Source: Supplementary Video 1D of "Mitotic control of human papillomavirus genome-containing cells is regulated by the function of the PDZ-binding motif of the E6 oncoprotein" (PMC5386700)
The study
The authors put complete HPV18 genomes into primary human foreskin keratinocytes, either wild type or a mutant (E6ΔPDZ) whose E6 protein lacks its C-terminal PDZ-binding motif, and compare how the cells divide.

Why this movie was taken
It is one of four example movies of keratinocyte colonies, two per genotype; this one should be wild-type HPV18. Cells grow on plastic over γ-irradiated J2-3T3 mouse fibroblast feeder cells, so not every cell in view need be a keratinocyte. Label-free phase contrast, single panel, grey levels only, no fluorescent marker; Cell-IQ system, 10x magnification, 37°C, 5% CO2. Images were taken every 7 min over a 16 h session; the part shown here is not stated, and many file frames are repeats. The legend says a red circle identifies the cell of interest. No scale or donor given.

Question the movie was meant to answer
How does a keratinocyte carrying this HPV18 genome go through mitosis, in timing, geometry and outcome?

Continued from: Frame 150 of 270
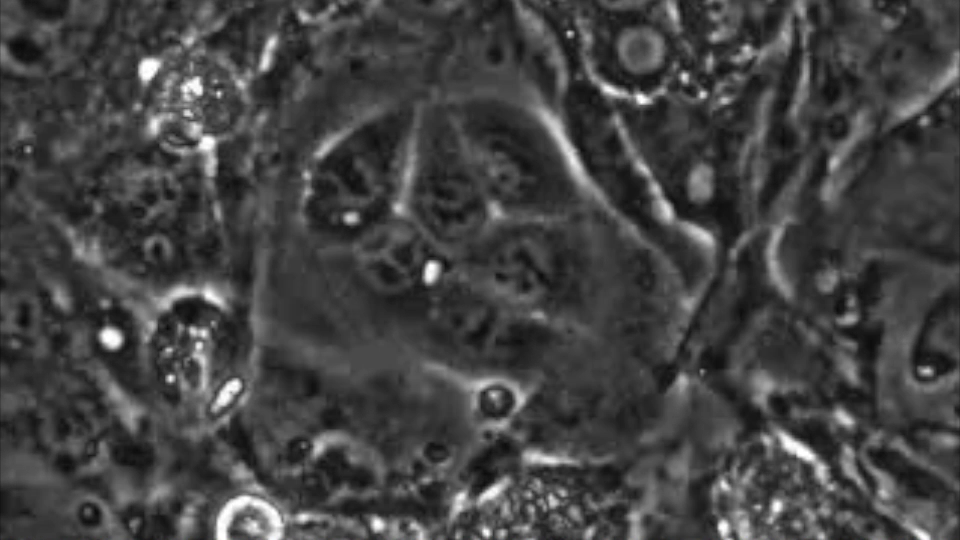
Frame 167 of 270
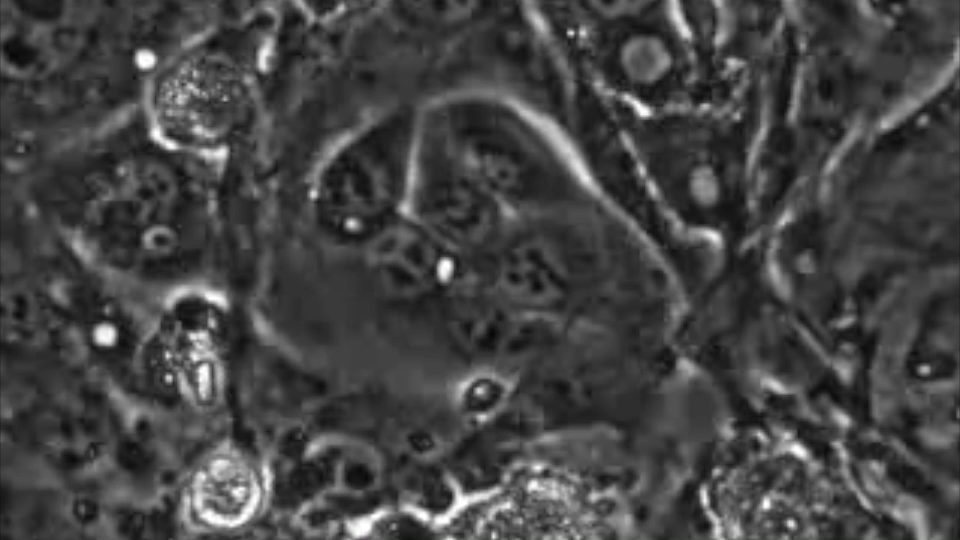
The daughters keep two interphase nuclei, but the border between them is fading. Its contrast has fallen by roughly half, with only the part near the three-way junction still clear, while the sister's border with the older colony cell beside it has grown sharper. Focus alone is therefore a poor explanation. The larger daughter's border with the flat neighbour below has thinned too. The nuclei have moved about a fifth closer and are swinging from side by side toward one above the other, so the contact is probably flattening or overlapping, or the cleft may be starting to regress. Nucleolar detail persists in both.

Their free edges now form one thick, smooth arc running down the flat neighbour, first strengthened along the larger daughter and then across its narrower sister. The edge has barely advanced, so it is probably steepening under shared actomyosin tension rather than migrating outward.

On the opposite side of the colony, a large flat cell's angular margin first blurred and then became a short, rounded edge, probably a local retraction.

Two distinct changes suggest about 14 min if 7-min spacing still applies. No death or renewed mitosis is visible in either daughter.

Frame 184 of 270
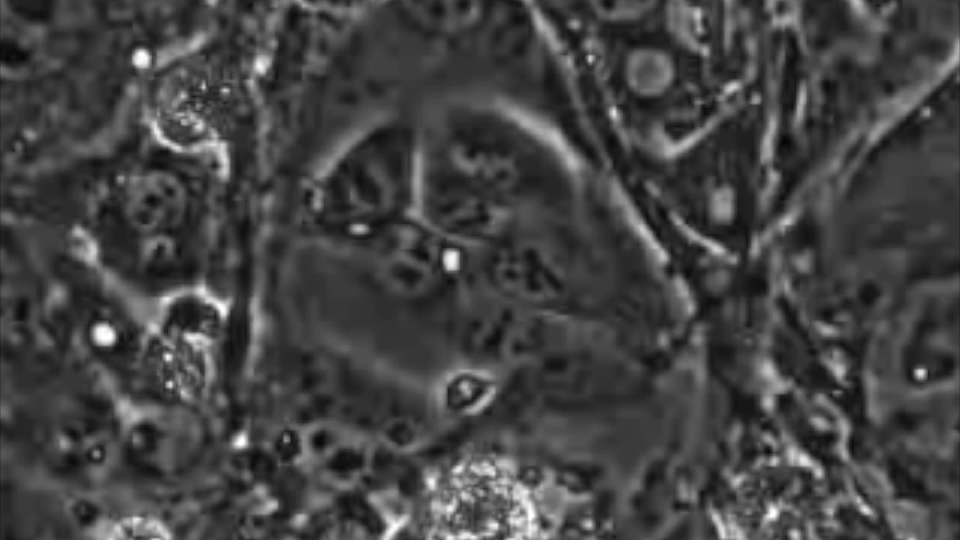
The daughters' shared border can no longer be traced, while the sister's border with the older colony cell stays sharp in the same pictures. The bright three-way junction at its base first smeared and then disappeared, and the two nuclei have swung further, so one now lies almost above the other inside what looks like one outline. Two explanations remain open. The daughters may overlap along a tilted, low-contrast contact, or the cleft may have regressed before abscission to give a binucleate cell. Both nuclei stay separate with dark nucleolar bodies, and neither daughter shows death or mitotic rounding.

Their outer arc is also less uniform. It has dimmed near the sister's border with the older cell, perhaps where the smooth cell beyond presses against it, and it now looks offset from the flat neighbour's margin. The single contractile margin I described was therefore temporary or overstated, although focus has shifted too.

On the opposite side, the flat colony cell's short oblique edge has given way to a granular sheet, with a faint, rounded inner contour around the cell's smooth cytoplasm. The sheet is probably a feeder uncovered as the colony cell draws in, because a nucleus with large dark nucleoli lies in it. Renewed spreading of a thin lamella would look similar. These two changes took probably about 14 min.

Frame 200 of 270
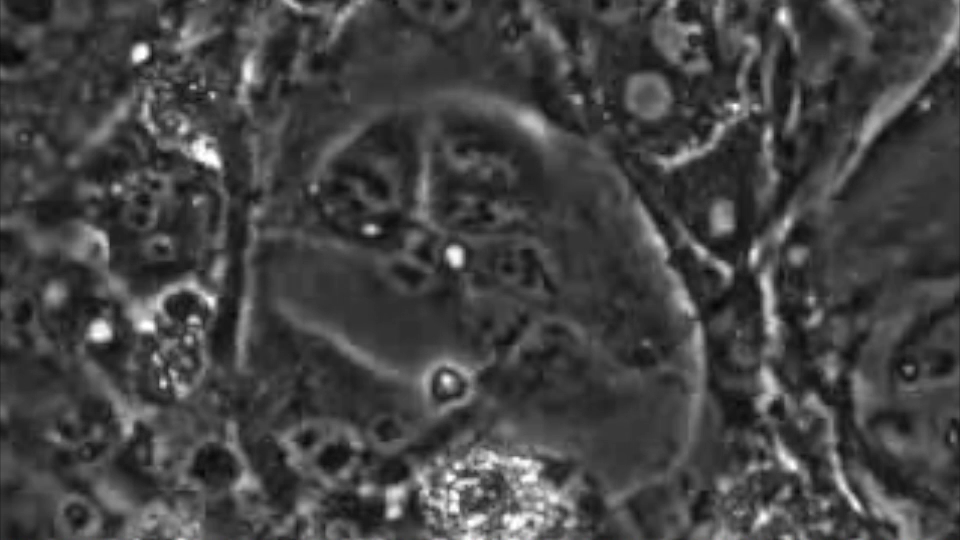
The colony margin is knitting back together beside the daughters. The inner contour that had made their arc look offset from the margin farther down first persisted, with a small kink where the two met, and then faded as one smooth, bright edge formed. This edge now runs from above the daughters around the lower flat cell, filling the former angular notch. Some outward spreading has probably been followed by actomyosin tension rounding the edge. The common margin I called temporary or overstated has therefore returned, though focus affects how continuous it looks.

Outside the colony, the facing cell first pushed its angular edge into a rounded, frilled lobe. That edge then became ragged and shorter, consistent with actin-driven ruffling and partial withdrawal.

The daughters' nuclei remain separate, with dark nucleolar bodies, but their shared border is still not clear enough to exclude late fusion. Neither daughter shows rounding or death over two changes, probably about 14 min.

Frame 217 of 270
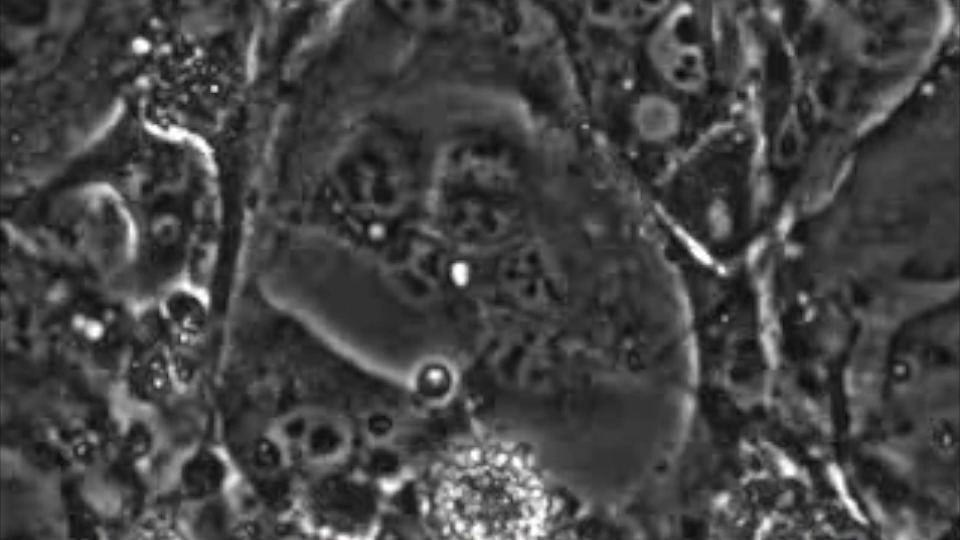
The daughters are flattening where their outer margin meets the smooth cell beyond. Their bright arc first broadened and doubled, then became a faint, flat-topped band, while the lower flat cell kept its sharp edge. The thick rim has probably thinned as cortical tension eased and cytoplasm spread against or beneath that smooth cell, so what I called a free edge may partly be a cell contact. The border beside the older colony cell has also softened toward this margin, though defocus could contribute. The continuous margin I described was again short-lived.

On the opposite side, the flat colony cell's smooth, thick cytoplasm now ends at a brighter, sharper contour. That edge is probably steepening under cortical tension over the granular sheet beyond it, which is more likely a feeder than this cell's own lamella.

The daughters' nuclei now lie one above the other, separated by a dark gap rather than a bright border, and both keep dark nucleolar bodies. Neither rounds or dies over two changes, probably about 14 min. A binucleate cell is a real possibility, but two overlapping daughters could still hide a faint contact.

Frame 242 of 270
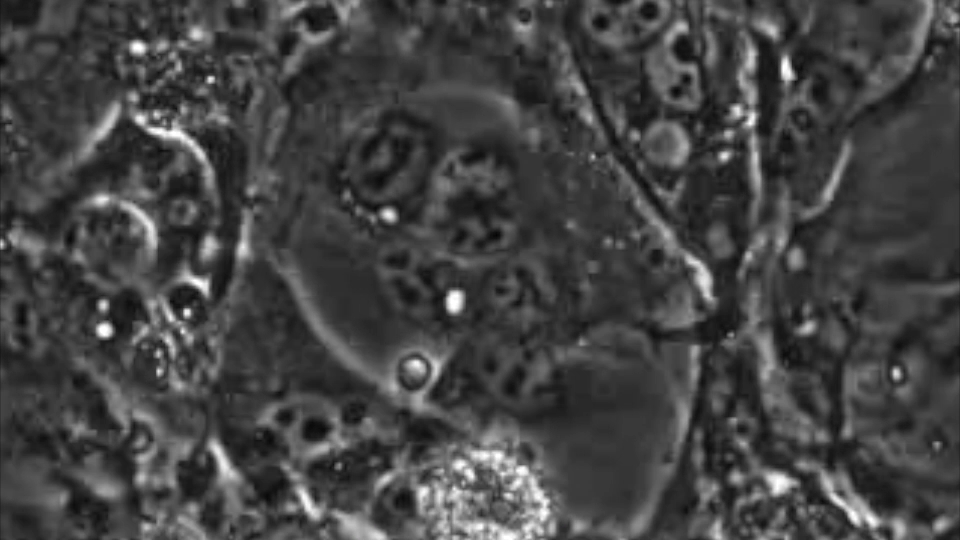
The lower flat colony cell is being remodelled where its outer margin meets the cells outside. A faint dark line there darkened into a thin, kinked band across the rim. The smooth cytoplasm below it then gathered into a bright, rounded edge, and finally the band thickened and swung more level as that contour curved inside the old margin. A neighbour, perhaps a feeder, is probably pushing or dragging a process over or under this cell, whose cortex contracts beside it. A cleft opening along a cell border would look similar, but this is not a division furrow: no mitotic rounding or chromosome separation preceded it.

Beside the daughters, the older colony cell is expanding toward their outer side. Its nucleus has become a broad, clear ring, and its border with them now bends over the nearer daughter nucleus. The rounding outer band above that nucleus may therefore belong to this older cell. The two daughter nuclei stay stacked with dark nucleolar bodies and no border visible between them.

On the opposite side, the flat colony cell's bright contour has curved into an arc, probably as its cortex rounds up.

Neither daughter nucleus shows mitosis or death over three changes, probably about 21 min. A binucleate cell remains possible.

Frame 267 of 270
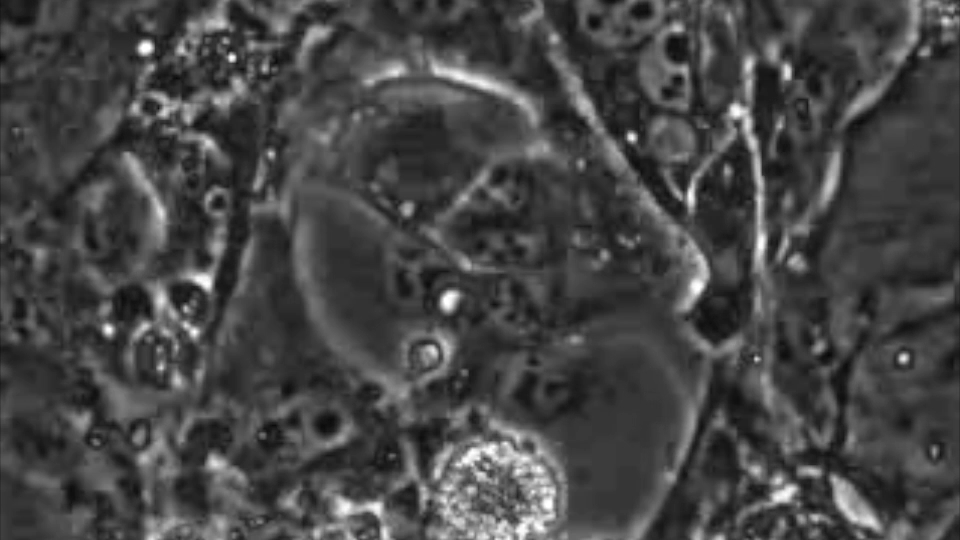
The older colony cell beside the daughters has abruptly thickened and drawn inward in the last exposure. It can be followed by the bright granules at its base. Its ringed nucleus persisted through the first two changes, then gave way to a smooth, dark lens under a bright outer arc and a sharp border with the cell below, much as the mother looked while rounding. Mitotic entry is possible, but no chromosome plate is visible, and cortical contraction or a focus change could look similar.

The same exposure sharpens the borders around the daughters. A bright oblique line separates the older cell from them, and another bounds them from the cell below. Both daughter nuclei, each with dark nucleolar bodies, lie on the same side of that oblique line with only a dark gap between them. This strengthens the case that cytokinesis regressed and left a binucleate cell, although an overlapping, steeply tilted contact could still escape phase contrast.

The dark band across the lower flat cell has withdrawn to a gap outside its rim, favouring a transient process or cleft. The opposite flat cell has drawn its upper corner into a rounded end, probably by cortical tension. Three changes suggest about 21 min.

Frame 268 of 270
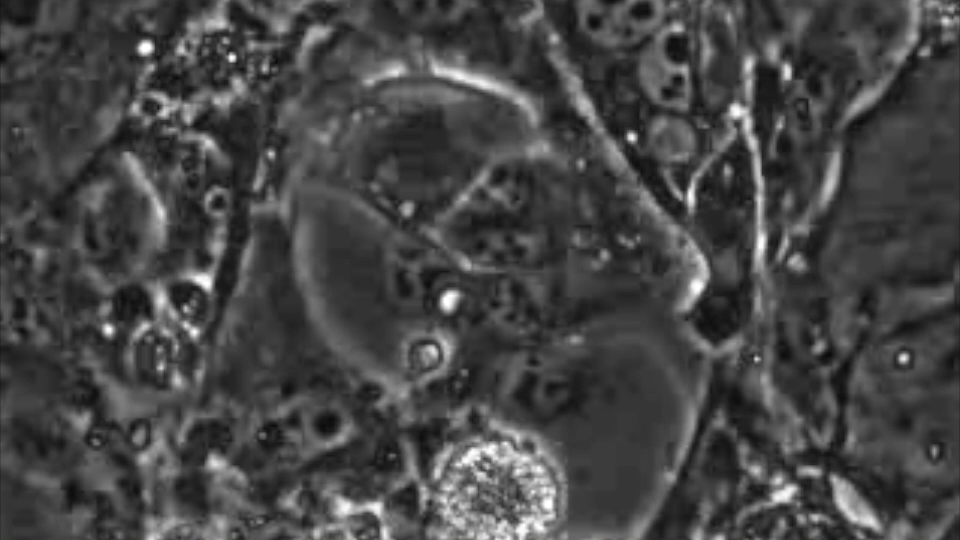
The colony has not visibly changed. The older cell keeps its dark lens shape, bright outer arc and sharp border with the cell below, and the two daughter nuclei keep the same dark nucleolar bodies on the other side of the oblique border. Because even fine granules stay in place, this is almost certainly the same exposure repeated, so it adds no time and does not show the thickened state persisting.

Whether the older cell is entering mitosis therefore still rests on one exposure. It shows no chromosome plate, separated chromosome masses or furrow. Loss of visible nuclear detail under a steeper edge fits early rounding, but cortical contraction or defocus would look similar.

The missing border between the daughter nuclei is not new evidence here either, since it is the same picture. The bipolar, planar division followed earlier gave two daughters that respread, but whether they stayed two cells is unresolved.

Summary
This human keratinocyte, listed in the supplement as a normal wild-type HPV18 division, divided without leaving its small colony. Times assume 7 min per exposure, allowing for three exposures that appear to be missing (42–59, 67–84, 117–134). It began flat, with nucleoli (frame 1), then narrowed and lost its last nucleolus (9–17), as expected when CDK1 triggers mitotic entry. It stayed a lens, wedged between its neighbours. Chromosomes probably congressed by frame 25. A plate then formed and split along the cell's long axis, and by frame 42, about 28 min after the last visible nucleolus, a furrow cut in from the free edge. Two similar daughters had formed by about 42 min (59). They flattened, the one beside the older cell first, and rebuilt nuclei by about an hour (84), with a border between them. Afterwards, actomyosin and actin probably kept remodelling the colony margin.

From frame 159 the daughters' border faded and by 184, about 2 h after furrowing, it was untraceable. Their nuclei drew closer and swung from side by side to one above the other. At 267 the older neighbour, not a daughter, thickened.

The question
Partly answered. Timing and geometry are fairly clear: frames 9–59 show mitotic entry, a single plate, two-way segregation along the long axis in the colony plane, and a completed-looking furrow, with no obvious arrest. The 7-min spacing limits precision.

The early outcome is two similar, respread cells (84–134), with no death or gross missegregation, which fits the authors' label of normal. The final outcome is open: from frame 184 to the end, two nuclei seem to lie in one outline without a border. Abscission was never resolved. One wild-type cell cannot show what E6's PDZ-binding motif contributes.

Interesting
1. The daughters' border loses most of its contrast between frames 150 and 184 while the sister's border with the older cell stays sharp in the same pictures, so a general focus change does not explain it. Cytokinesis may have regressed before abscission, giving a binucleate cell. Confidence is moderate, because overlapping daughters could hide a tilted contact. In the E6ΔPDZ normal example the new border is still visible at the end, but that film probably stops only about 70 min after anaphase, too early to compare. Membrane and histone reporters, midbody staining and longer tracking would test this.

2. The cell that thickens and loses nuclear detail at the end (267–268) is the older neighbour, traceable by the bright granules at its base. It may be entering mitosis. Confidence is high on identity and low on mitosis, which rests on one exposure. Later frames and phospho-histone H3 staining would help.

3. The cell divided while incompletely rounded, and its furrow appeared first at the free edge (25, 42). Junctions may guide the spindle and resist the furrow. I am fairly sure of the geometry but not the cause. Dlg1, a target of high-risk E6, is required for spindle orientation in cultured kidney epithelium [PMC6679578]. Labelled E-cadherin and myosin, junction ablation, and Dlg or Scribble depletion in both genotypes would test it.

